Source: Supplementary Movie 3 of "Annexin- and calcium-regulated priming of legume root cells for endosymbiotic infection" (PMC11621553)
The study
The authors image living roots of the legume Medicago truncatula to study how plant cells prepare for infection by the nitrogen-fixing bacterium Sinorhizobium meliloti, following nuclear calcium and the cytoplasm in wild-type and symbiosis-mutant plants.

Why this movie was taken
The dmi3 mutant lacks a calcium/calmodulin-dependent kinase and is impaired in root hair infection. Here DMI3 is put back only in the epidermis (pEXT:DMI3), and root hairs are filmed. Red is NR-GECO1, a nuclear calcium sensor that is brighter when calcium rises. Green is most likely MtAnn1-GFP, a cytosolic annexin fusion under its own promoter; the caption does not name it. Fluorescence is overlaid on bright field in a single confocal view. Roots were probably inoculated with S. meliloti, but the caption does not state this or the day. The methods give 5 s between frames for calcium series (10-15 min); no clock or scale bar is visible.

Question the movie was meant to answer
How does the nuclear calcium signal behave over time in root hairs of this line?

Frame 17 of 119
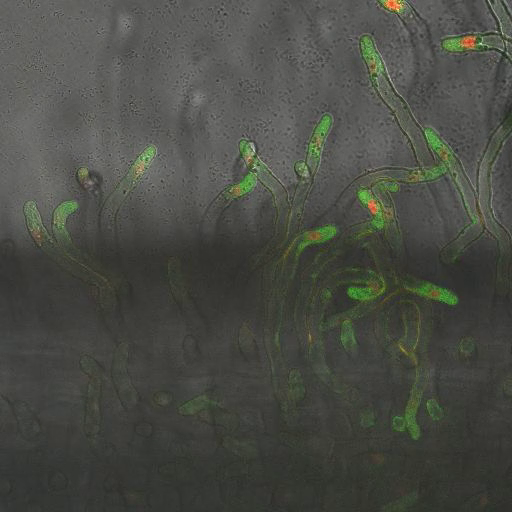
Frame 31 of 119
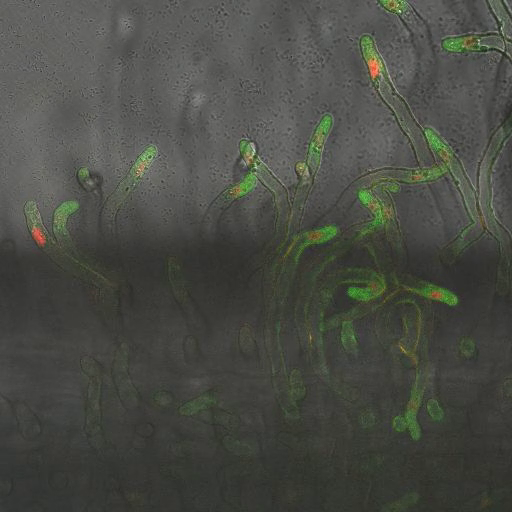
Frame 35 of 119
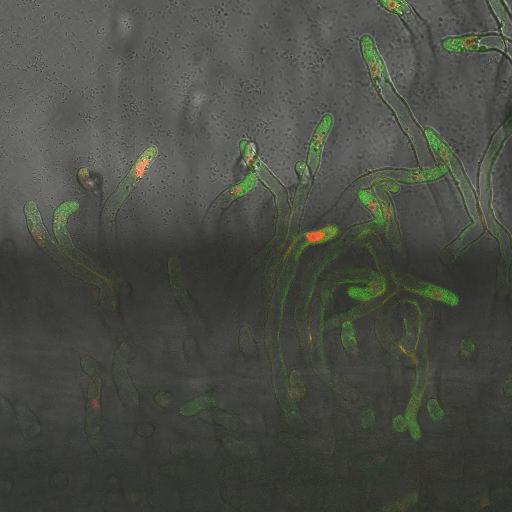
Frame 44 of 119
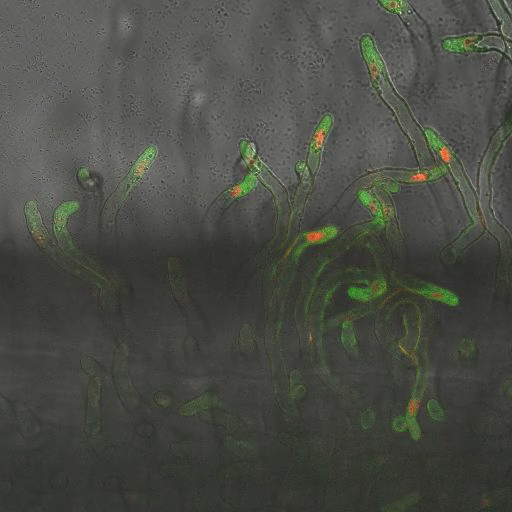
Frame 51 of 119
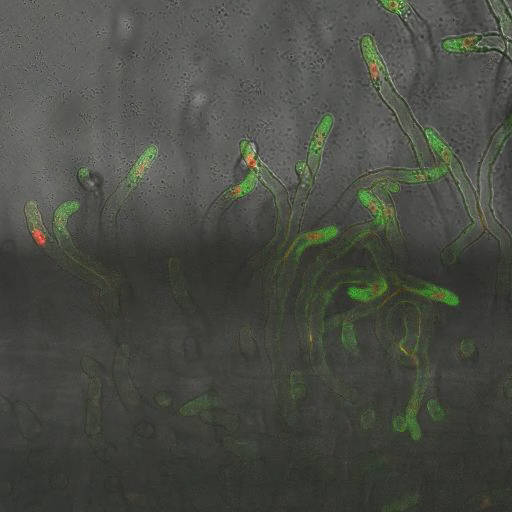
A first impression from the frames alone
Cells near the root surface may run a slower calcium rhythm than the hairs. Three weak nuclei near the root surface flash in place but rarely. One is bright at frames 7, 38 and 68, nearly equal gaps of 31 and 30 frames (about 150 s if frames are 5 s apart), and seems still faintly raised at 41 and 71, which would mean slow decay. A second is seen at 34-35 and 71 (37 frames). A third, beside a short hair end, is seen at 1, 54, 89 and 108. Most bright hairs repeat every 7-11 frames. The notes followed mainly the second of these. If real, the slow class could be non-hair epidermal cells, hair bases or outer cortex. That matters here because DMI3 is restored only in the epidermis, and in other work low-frequency spiking marks cells not yet being entered. Caveats: the nuclei are dim, their depth is unknown, and spikes may be missed.

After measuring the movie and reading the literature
Slow calcium flashes, but mostly in hairs
Dim nuclei seen over the root surface do flash with calcium less often than most hairs in this movie, but seven of the eight lie in or against outlines that look like root hairs, and their rates fall inside the range the paper itself plots for root hairs.

Do cells near the root surface keep a slower calcium rhythm than the hairs in a dmi3 plant with DMI3 restored only in the epidermis? A slow group is there; its assignment to another cell type is not supported. Layer cannot be tested: there is no depth stack, wall marker or bacterial channel.

I followed 26 nuclei through 119 frames. Nucleus B fires cleanly twice, at 34 and 71. Nucleus C fires five times, at 1, 25, 53, 89 and 109; the first reader missed one. Nucleus A gives one strong spike at 38 amid weak, drifting plateaus, not a 30-frame rhythm. By the paper's peak rule, 7 of 8 dim nuclei give 1-4 spikes, whereas 16 of 18 hair nuclei give 10-18.

The difference is not simply missed spikes: hair traces shrunk to the dim nuclei's height and noise keep 92-100% of their peaks (nucleus 51 not simulated). For B and C it is not focus either, because their surroundings and position stay unchanged in flashes. A's plateaus may partly be focus.

The first reader's spatial trend holds. Slow nuclei are 7 of 9 over the root but 2 of 17 elsewhere; a slightly higher cut gives 7 of 11 against 2 of 15, p=0.014. Rate also rises with brightness (rho 0.48). Both go against pure chance variation among hairs.

What does not hold is that these are a different kind of cell. Seven of the eight dim nuclei overlap or touch tube- or ring-shaped outlines like hairs lying flat or seen end-on; only A does not. Three fit only partly, and an overlapping hair could mislead. Two well-resolved bright hairs are just as slow, with three and six spikes, while a hair end over the root fires 17 times.

The paper's own plots make such rates ordinary for hairs: 0 to about 20 per 10 minutes in inoculated wild type, median about 2; 43 of 183 non-infected R108S hairs with two spikes or fewer. It reports no cortical spiking in this line but shows no traces. Its statement that hairs never show low-frequency spiking probably concerns remodelled hairs, and is hard to square with its plotted infected hairs.

The other movies add little: 0 of 2 faint nuclei in Movie 2 pass threshold.

I conclude that these are mainly slow-responding hairs over the root (about 70%). Why they cluster there, through age, infection stage or depth, is untested. A separate epidermal or cortical class remains possible.

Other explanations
1. A separate non-hair epidermal class or epidermal cell bodies with a slow rhythm: about 15%. For: spatial clustering, p=0.014, and dim against hair p=0.0003; A has no hair outline. Against: 7 of 8 touch hair outlines; 2 of 18 hairs are slow; 2 of 9 nuclei over the root are fast or hair-like (h60 and 51).
2. Outer-cortex low-frequency spiking despite epidermis-only DMI3: about 5%. For: B's two SNR 2 spikes resemble primed-cortex traces. Against: the paper saw none in this line's cortex; outlines; no depth data.
3. Detection loss hiding frequent spikes: about 5%. Against: 92-100% recovery. For: rate rises with brightness (rho 0.48, p=0.012), and compression may erase spikes of uneven height in the faintest (A, 58, 59).
4. Nuclei leaving and entering focus: about 5% as the main cause. Excluded as likely for B and C; about 30% as a contributor to A's plateaus and shift.

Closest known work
Nearest: PMC11621553 (source, opened). Same sensor and line; already plots the broad hair range, including 0-5 spikes per 10 min, in A17, sunn and R108S. New here is only that slow nuclei are also present in one pEXT:DMI3 movie and cluster over the root surface.
PMC3880239 (opened): intrinsic cell-to-cell variability and irregularity of symbiotic spiking, root hairs and non-hair cells under different stimuli; differs in sensor and purified signals.
PMC6539980 (review, opened): hair periods 50-100 s, slower in younger hairs, infrequent irregular cortical spiking before entry; no data on this line.
PMC3908372 (opened): no match for my words; not used. The original Sieberer et al. paper was not found.

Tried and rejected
A 30-31 frame rhythm in A. Slow decay as a class trait (A, partly 62). Focus movement for B and C. Hair-rate spikes missed. MtAnn1-GFP level as predictor: rho 0.56 over 25 nuclei but 0.08 within 18 hairs. A Movie 2 counterpart. I also withdraw my own earlier statement that surface position predicts rate poorly: a check shows clustering.

